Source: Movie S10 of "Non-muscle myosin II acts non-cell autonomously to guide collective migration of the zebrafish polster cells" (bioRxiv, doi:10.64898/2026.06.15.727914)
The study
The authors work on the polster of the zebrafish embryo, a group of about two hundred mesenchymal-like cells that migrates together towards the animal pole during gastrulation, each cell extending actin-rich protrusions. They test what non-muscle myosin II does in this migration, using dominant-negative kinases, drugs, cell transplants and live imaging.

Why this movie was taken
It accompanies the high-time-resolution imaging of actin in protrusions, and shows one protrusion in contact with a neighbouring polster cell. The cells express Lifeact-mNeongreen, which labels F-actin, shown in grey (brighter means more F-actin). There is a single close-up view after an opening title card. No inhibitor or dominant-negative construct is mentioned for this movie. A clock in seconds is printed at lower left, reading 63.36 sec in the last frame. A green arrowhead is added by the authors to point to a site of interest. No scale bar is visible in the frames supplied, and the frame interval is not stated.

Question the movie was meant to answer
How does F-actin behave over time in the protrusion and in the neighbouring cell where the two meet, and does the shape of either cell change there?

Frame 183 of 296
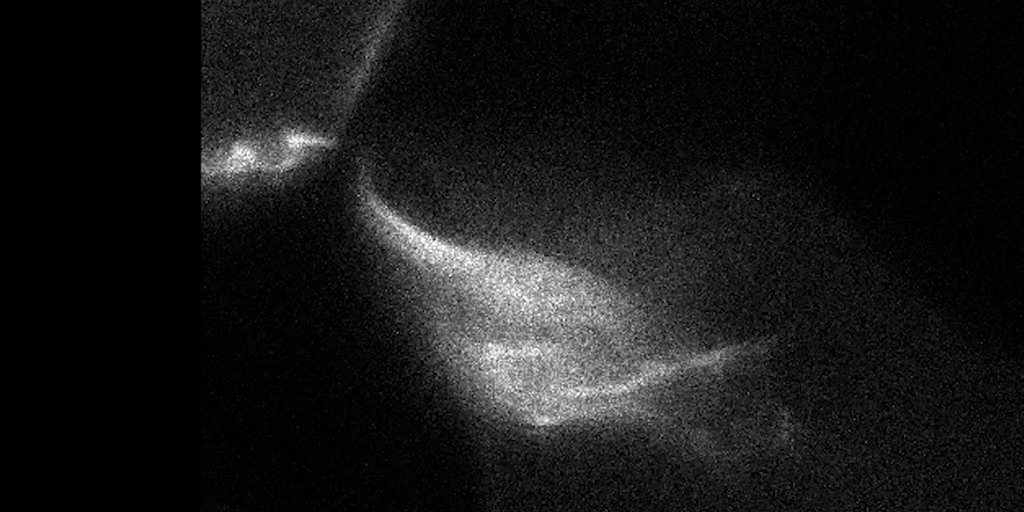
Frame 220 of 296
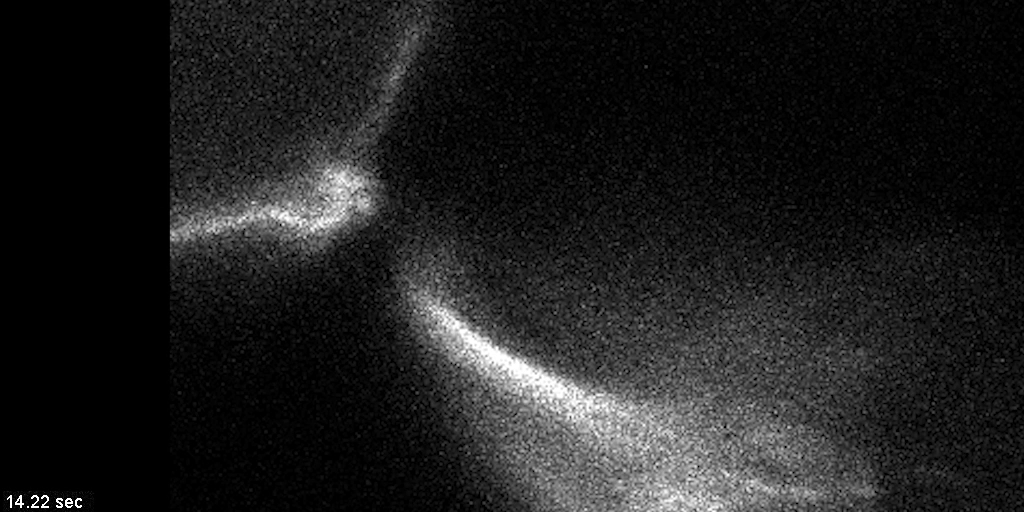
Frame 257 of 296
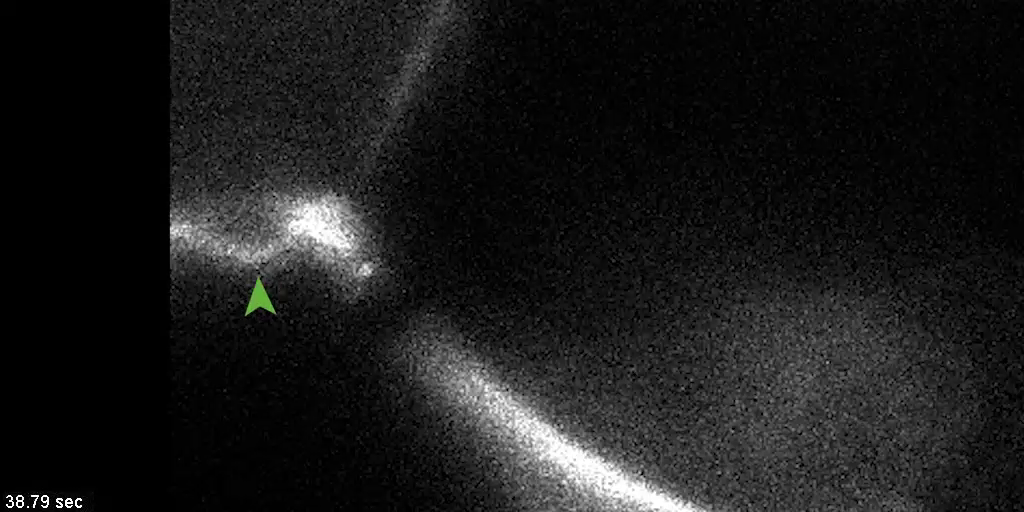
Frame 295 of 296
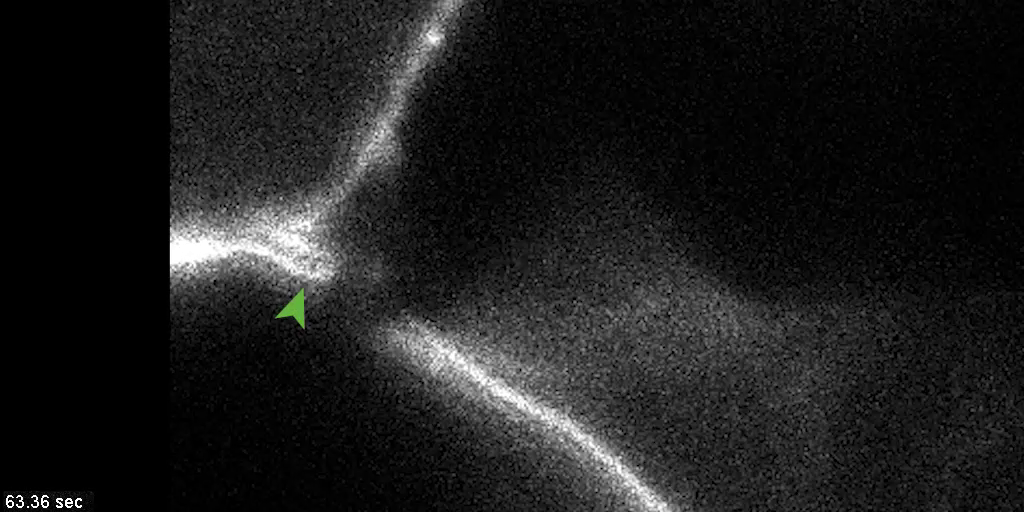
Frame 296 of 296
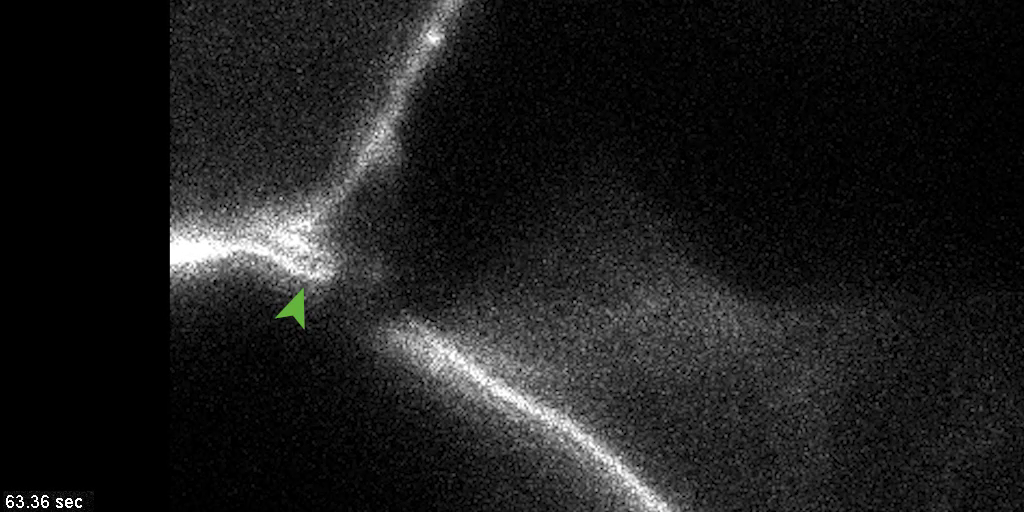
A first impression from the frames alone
A cortical fold forms late and travels toward the contact after the tip has stopped retreating. Seen: the lower edge starts to bend around 31 s, the kink advances toward the contact through about 58 s and closes into a loop, although the tip's retreat stalls near 35 s and later reverses. Cortex ahead of the kink draws back as the kink advances. Inference: the fold may not be a direct print of the pull. It could be a slack cortex buckling on unloading, a delayed contraction of the neighbour, or surplus edge fed in from farther away. Fold persistence would mean a pull lasting tens of seconds leaves a longer-lived shape change.

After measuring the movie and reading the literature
Pulled cell's edge folds as pulling tip stalls
In the one recorded pair of zebrafish cells, the edge of a cell held by its neighbour's protrusion bends into a fold, already marked by the authors, that begins at about the moment the protrusion tip stops retreating, while actin in the middle of the protrusion is still moving backward.

This rests on one cell pair in one movie, and no perturbation can be run from the files; cause is therefore untested.

A zebrafish polster cell reaches a neighbour with an actin-rich protrusion. For about 35 seconds the tip retreats and the neighbour's corner follows, about 2.1 um against 2.4 um. That is correlative evidence of mechanical coupling, as the authors say.

The fold in the neighbour's lower edge is real. The edge is nearly straight between 13 and 23 s, begins to bend at 33.1 +/- 2.3 s, and the fold reaches about 0.76 um by 52 s while its crest moves toward the contact and merges with the bright actin knot. The tip stalls at about 36 s and the corner at 34-35 s. So the fold starts with the stall rather than after it; most growth follows. The tip re-advances from about 50 s.

Some results cut against the reader's inference. A similar fold was present in the first 10 s and moved the same way while the tip was retreating, so only 1 of 2 folding episodes goes with a stall. The corner does not recoil along the pull axis. Actin in the central shaft keeps moving rearward at 0.165-0.187 um/s from 39 to 50 s, in 3 of 3 windows and near its earlier speed; across four strips all 12 windows are positive but only 7 reach 0.12 um/s. Two weaker methods gave slow or no late flow in parts of the shaft, so I claim continued flow only for the central strip.

My preferred reading, at 0.45, is buckling by compression along the edge: cortex carried toward the contact meets a corner that has stopped. A direct test of edge texture found motion toward the contact in both folding episodes and little between them, but with weak scores, and the first episode shows that a stopped corner is not required. Slackening on unloading, or a direct effect of the pull, each remain at 0.2. Contraction of the neighbour is possible: its displayed cortical actin rises threefold with cytoplasm unchanged, mostly after onset. A change in focal plane may add to this.

The paper already reports the fold as cortical actin buckling and its arrowhead follows it, without timing or a plot. The nearest other paper opened, on Drosophila histoblasts, shows compressive folding of cell borders over hours. What is left as new is the order of events in this pair. None of four other movies could repeat it. The next test is to cut the protrusion during retreat and just after the stall, with a membrane marker and bleached marks along the edge.

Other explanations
1. Slack cortex buckling on unloading (first reader), 0.2. For: onset at the stall; edge nearly straight (arc/chord 1.03-1.06) at 10-28 s and 1.19 afterwards; some flow measures fall late. Against: no recoil, central-strip flow continues, a fold moved during retreat.
2. Direct product of the pull, as the authors imply, 0.2. For: rearward flow during growth and the earlier fold during retreat. Against: the corner is no longer being displaced when the second fold grows.
3. Contraction of the neighbour's own cortex, 0.1, and possibly a part of the best explanation. For: displayed left-cortex signal rises threefold (67 to 207) while its cytoplasm (36 to 34) and the pulling cell (16.7 to 16.7) do not change. Against: the rise is mainly after 38 s, after fold onset; no myosin label; display saturates late.
4. Plane slipping in z past an existing fold or ruffle, 0.05 as full cause, may contribute. For: right edge and left cortex brighten together late; single plane. Against: continuous crest travel and unchanged body signals.

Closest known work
Source preprint (opened): the same fold in the same movie, said to occur 'in some instances'; lacks timing. PMC11175506 (opened, passages read): Drosophila histoblast junctions go from straight to folded by compressive buckling; same is folding of an actin-lined cell border that is too long for its span, different are tissue, cause (junction growth versus apical shrinkage) and hours rather than seconds. PMC6018151 (not opened, abstract only): cell-free actomyosin sheets buckle. PMC3545444 (not opened, abstract only): myosin buckles membrane-bound filaments. Left as new: only the order of events in one cell pair. Eight title-and-abstract searches found no paper that times such a fold against a pulling protrusion, which is a limited search.

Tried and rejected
Half-maximum edge trace: the masked arrow made a false diagonal. Phase-correlation flow failed on a library argument. Structure-tensor flow gave only 0-0.04 um/s late, against persistence of flow; I trust it less because it had no control and reads low in noise, while the shear search recovered synthetic speeds within about 0.02 um/s. Cross-correlation of the distal shaft gave zero or forward motion late in most strips, also against persistence, probably because the tip edge dominates; its proximal half stayed at 0.15-0.21 um/s. Pre-stall side strips are also mixed (-0.04 to 0.10 um/s). Edge-texture tracking supports feeding only weakly. Bleaching or laser change: body and background flat. Duplicate playback frames removed. Unpulled-edge control: S8 WT neighbour outline smooth for 60 s, no such fold in S5 or S6, none matched in zoom and frame rate. S9 too small to see neighbour cortex.

